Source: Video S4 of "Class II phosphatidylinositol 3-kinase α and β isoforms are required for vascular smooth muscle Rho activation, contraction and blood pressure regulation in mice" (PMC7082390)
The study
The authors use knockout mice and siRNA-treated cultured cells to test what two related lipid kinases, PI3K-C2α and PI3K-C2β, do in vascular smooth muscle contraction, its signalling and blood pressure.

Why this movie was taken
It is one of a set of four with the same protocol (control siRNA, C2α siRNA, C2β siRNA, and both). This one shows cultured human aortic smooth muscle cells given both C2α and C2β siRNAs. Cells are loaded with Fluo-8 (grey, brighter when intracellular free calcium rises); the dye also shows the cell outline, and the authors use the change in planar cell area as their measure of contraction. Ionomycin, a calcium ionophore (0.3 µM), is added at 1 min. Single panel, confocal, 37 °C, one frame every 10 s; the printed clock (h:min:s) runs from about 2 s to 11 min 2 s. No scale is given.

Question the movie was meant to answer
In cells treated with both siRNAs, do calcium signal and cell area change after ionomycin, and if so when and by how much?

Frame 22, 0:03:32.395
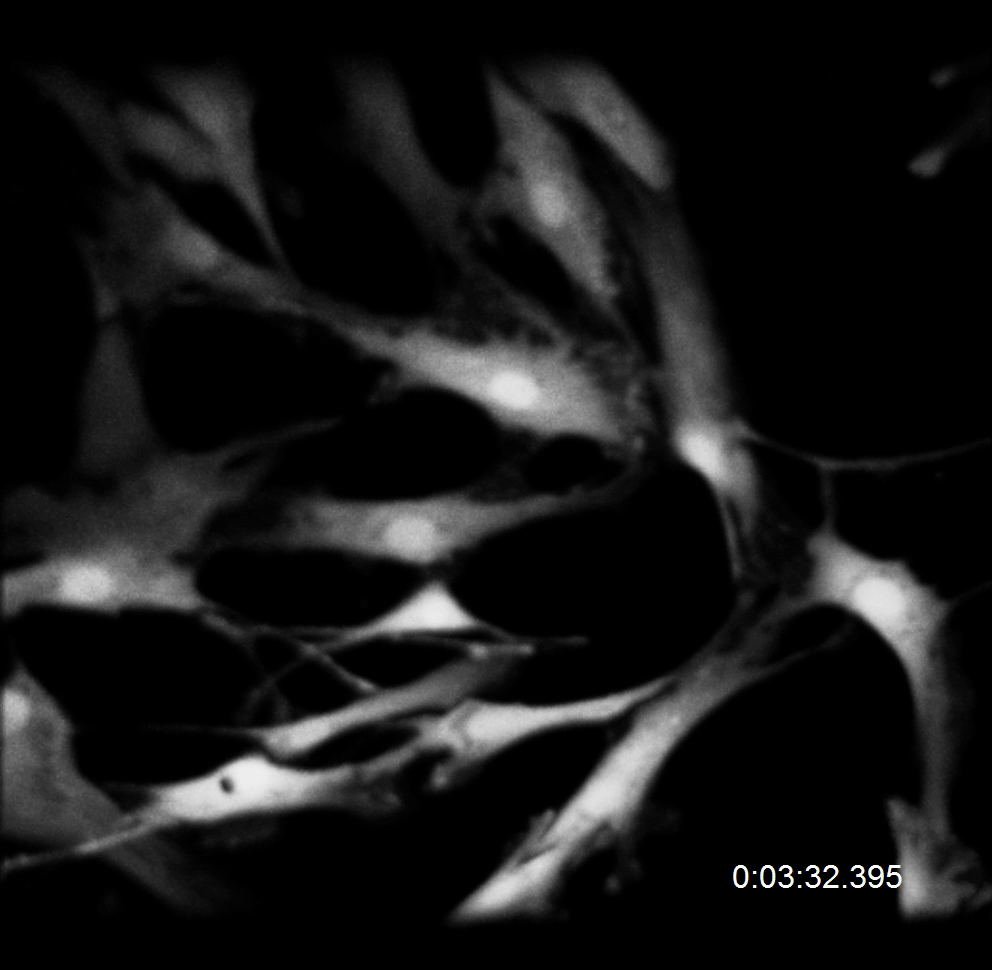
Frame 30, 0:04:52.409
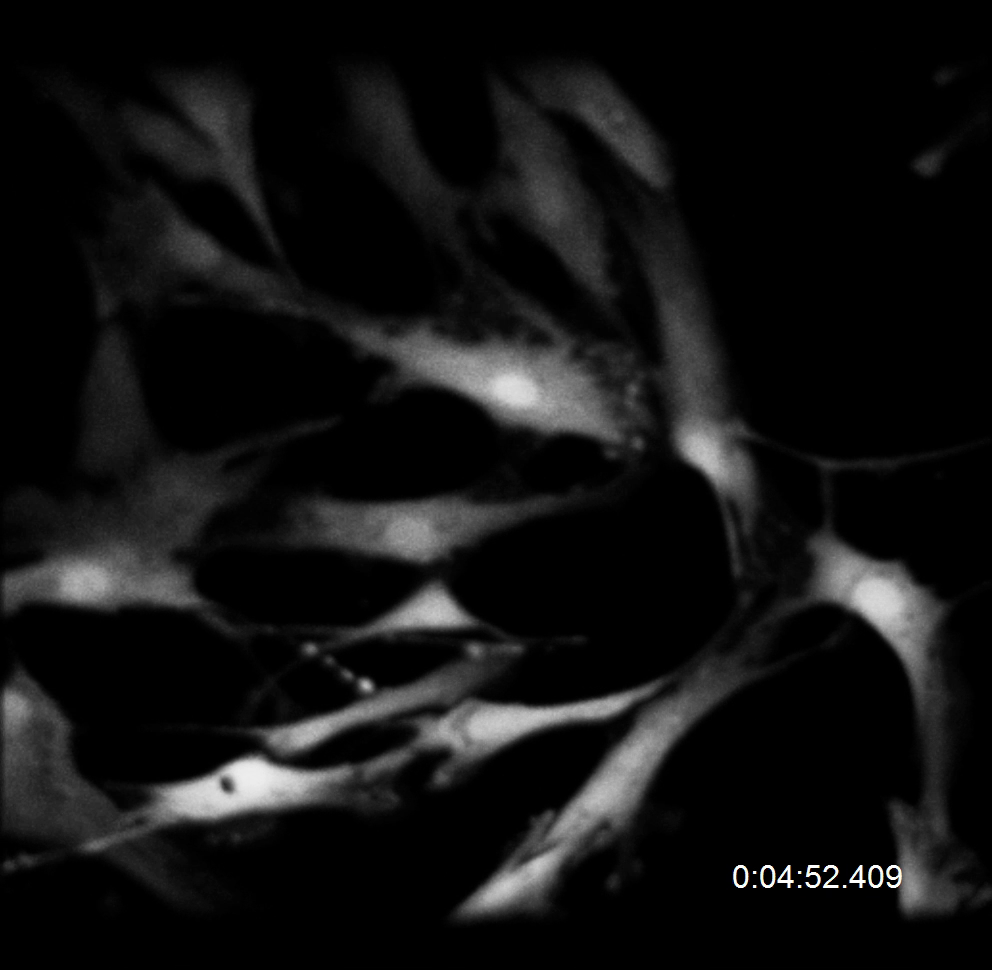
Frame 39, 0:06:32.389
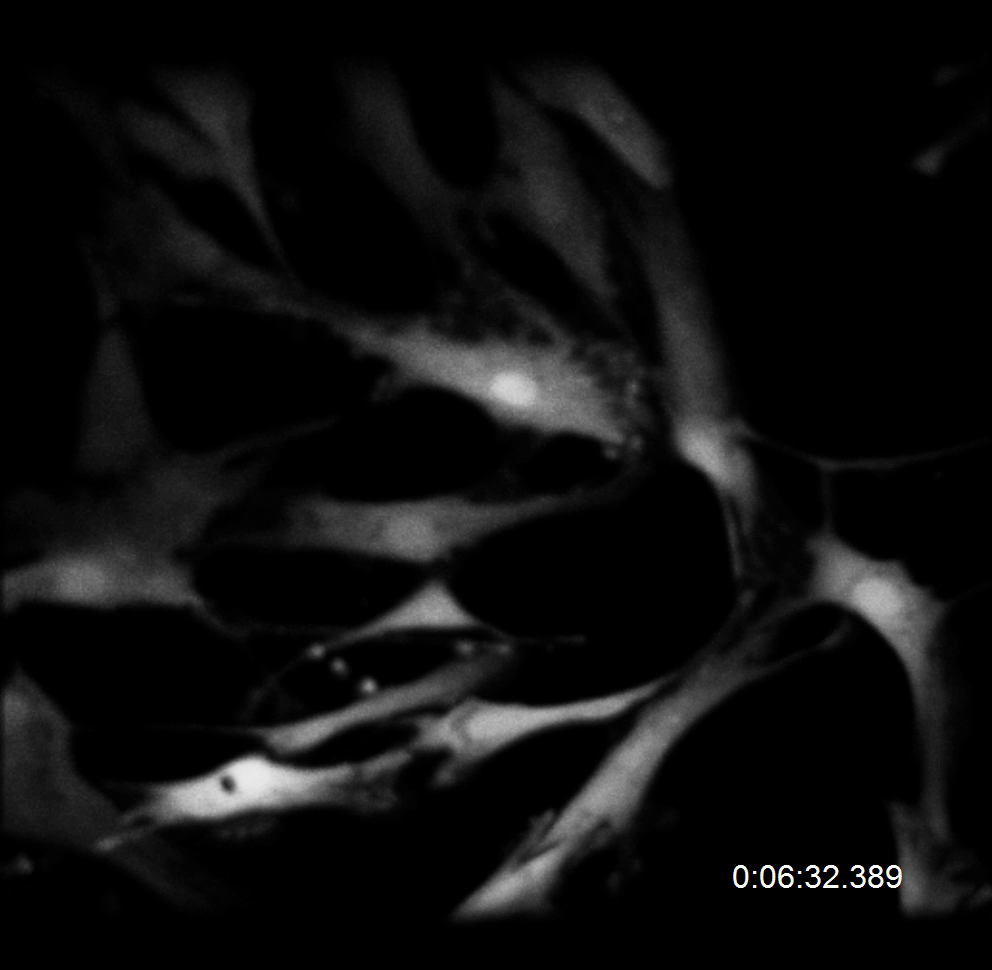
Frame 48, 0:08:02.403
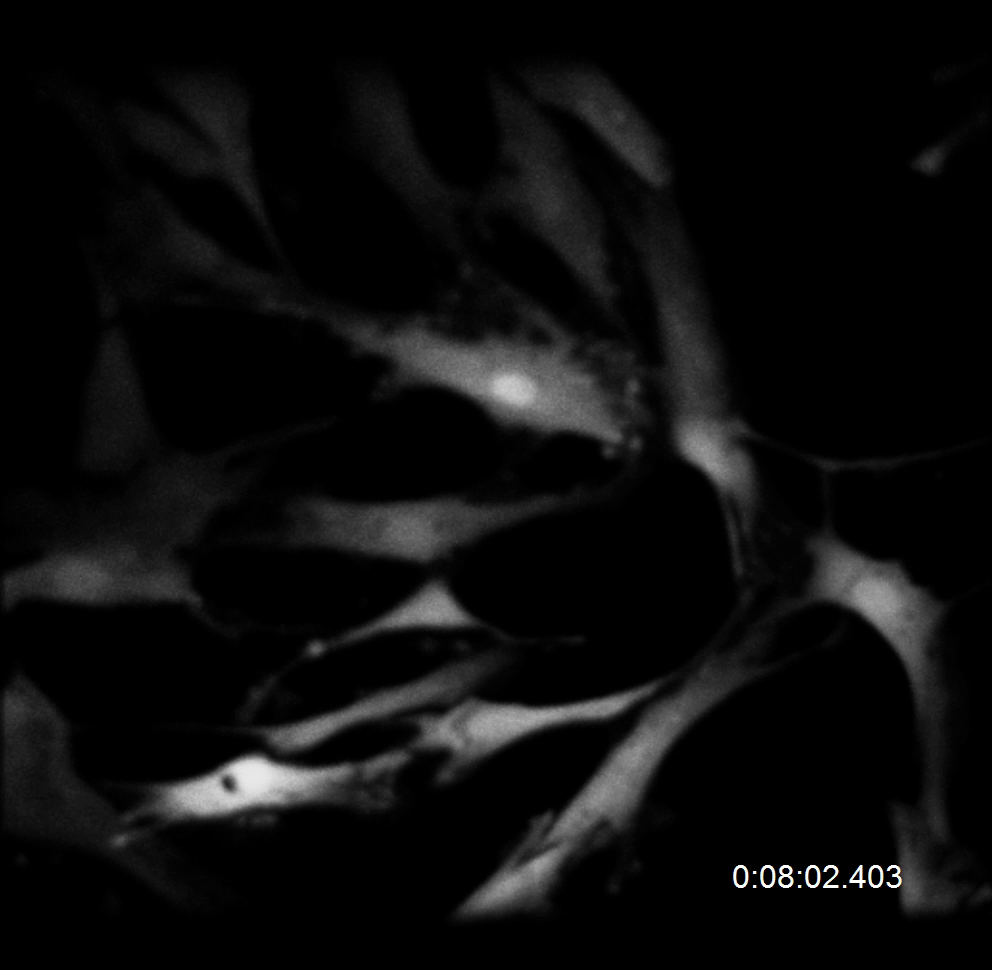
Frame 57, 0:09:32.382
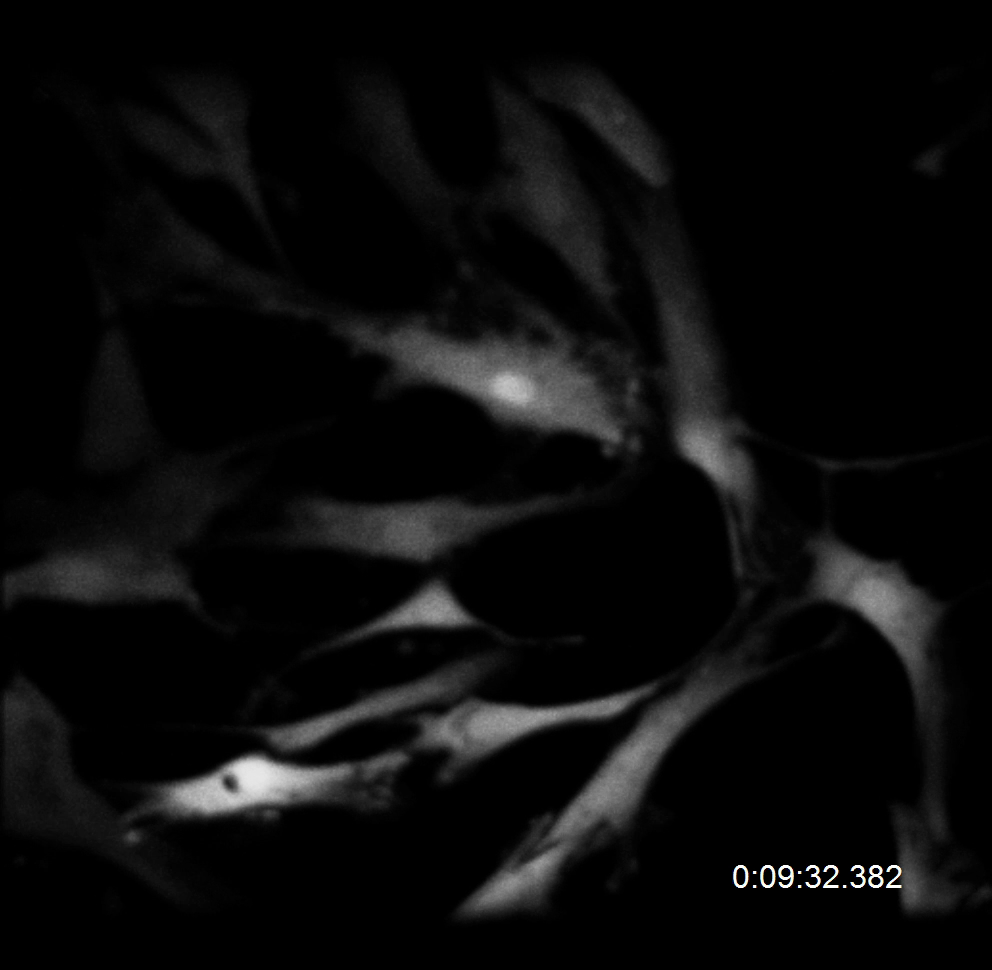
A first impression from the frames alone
The cell that keeps its Fluo-8 signal longest is also the one that retracts, apparently at both ends. Seen: most neighbours fade to or below their pre-drug level. This cell's body stays bright and by eye looks as bright or brighter around 6-9 min than at 2-3 min, although bleaching should dim it. Over the same period it loses its tail, draws in the stump and gathers its lower apron into beads. Its opposite, fan-shaped end also becomes ragged and perforated, which the notes do not discuss. Known: sustained calcium can maintain myosin activity. Inference: this may be a weak, partial contraction in a cell with prolonged calcium, incomplete knockdown, or a small leak where the tail severed. If so, calcium duration rather than absent contractile machinery could explain the quiet neighbours. A thickening cell would also look brighter at constant calcium.

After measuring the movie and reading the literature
Slowest-fading cell retracts; calcium link untested
In one movie, the one cell of the field that clearly draws in a stump of its tail also keeps the largest share of its peak calcium-dye signal, but it never brightens late, it rose less than most neighbours, its shape change began within about a minute of the drug, and neither this movie nor the paper can show whether lasting calcium causes the retraction.

What cannot be settled comes first. Whether lasting calcium drives this cell's retraction needs a ratiometric dye, a volume marker and knockdown level per cell; none exists here. My attempt to correlate retention with shape change failed its own control: the index ranked the visibly retracting cell only 12 to 14 of 22. Its null results in four movies are therefore not evidence.

Seen in one cell of one movie: the tail straightens from frame 10, beads by about frames 12-16, and leaves a stump that creeps inward from x 94 to 139 between frames 31 and 66. The lower apron folds in and beads; the opposite fan loses its rim mainly before frame 17. Area without the tail falls 9 to 16%, much like 11 and 13% in two fading neighbours, but outlines there were unreliable.

Its brightness claim is half right. It never brightens late: the nucleus reads 232 at 3 min and 223 at 8.5 min. As a fraction of peak it is the slowest to fade of 22 seeds, and video compression does not explain this, because equally bright pixels elsewhere fell to 0.36 while its own kept 0.86. As a ratio to its start, the paper's measure, it rose only about 1.7-fold and at 5 min was below several neighbours.

My preferred account, now about 45%, is coincidence: a cell with the brightest start of 22, perhaps heavily loaded or thick, that also kept some contractility. The test for its first half did not repeat: starting brightness predicted slow fading here (rho 0.51) but in 0 of 3 other movies, and here not without the two brightest seeds. Thickening alone is about 20%.

The calcium-duration idea is about 20%. Against it, shape change begins within about a minute, while most cells are bright; strands of the triangular cell bead and vanish as that cell fades; one control cell stays bright with its body in place, though one arm thins. For it, the second slowest fader also beads its margin, and shape change leans positive with F/F0 at the widest patch (rho 0.38, p 0.08).

The paper plots both halves. Fig. 6b has double-knockdown cells contracting by up to about 60%, and Fig. 6c has a few long calcium traces, never paired. Fig. 7 shows weak, brief myosin phosphorylation and Fig. 9 a slow, small Rho rise, which could suit a slow partial retraction. Only the coincidence in one cell is new, and it is weak evidence.

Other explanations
(a) Prolonged calcium sustains the retraction (about 20%, raised from 12%). For: best retainer retracts; the second best (x510,y386) also beads along its right margin from about frame 25 though its lower edge moves only about 3 px, so 2 of the 2 best retainers show margin beading; shape change against F/F0 leans positive at the widest patch (rho 0.38, p 0.08); in C2β retention and shape lean positive at the smallest patch (0.43, p 0.08). Against: shape change starts before retention differs; 1 triangular cell's left strands bead and vanish while its body falls to 0.53 of baseline, though those strands may belong partly to neighbours; 1 control cell (x845,y423) ends at 1.87 times baseline with its body in place, although its left arm thins. Duration could still matter for how retraction continues.
(b) Thickening or dye redistribution alone (about 20%). For: left part falls to 0.55 of baseline while nucleus holds 1.3. Against: the whole-cell integral also fades slowly, 1.91 to 0.97 of baseline, field 3.75 to 0.64; a confocal section does not capture full volume.
(c) Leak at the severed tail (about 5%). Against: no late rise.
(d) Display compression alone (about 3%). Against: brightness-matched pixels.
(e) Other, about 7%. Incomplete knockdown is compatible with the main account or (a) and untestable.

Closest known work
PMC7082390 (source, opened): nearest. Same cells and drug; per-cell calcium traces and per-cell contraction are both there, unpaired. What is left as new is only one cell in which slow fading and partial retraction are seen together. PMC10880540 (opened, passages): single-wavelength dye brightness depends on indicator concentration and path length, and ionomycin may not saturate Fluo-4 (which weakens my dye-ceiling idea); neurons, no contraction. PMC8419454 (opened, passages): vascular smooth muscle calcium and area after a thromboxane mimetic; area averaged per field; no pairing in the passages found. PMC6863396 and PMC7817837 (abstracts only): RhoA/ROCK-dependent rear retraction; calcium in expanding blebs; different cells and stimuli.

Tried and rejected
Rejected claims: late brightening; display compression as sole cause; leak step. Withdrawn from my first report: the null correlation between retention and shape as evidence (index fails its positive control), 'the second slowest fader hardly moves' (its right margin beads), and the baseline-retention relation as general (0 of 3 other movies). Also against my reading: two high-F/F0 left-hand seeds have shape ranks 1 and 5 of 22 (1 and 2 with wider patches), although by eye those cells keep their outlines, so the index may be following fading. Kymograph tip positions were noisy; watershed outlines leaked. Searches (titles and abstracts only) found no paper pairing calcium duration with retraction cell by cell.

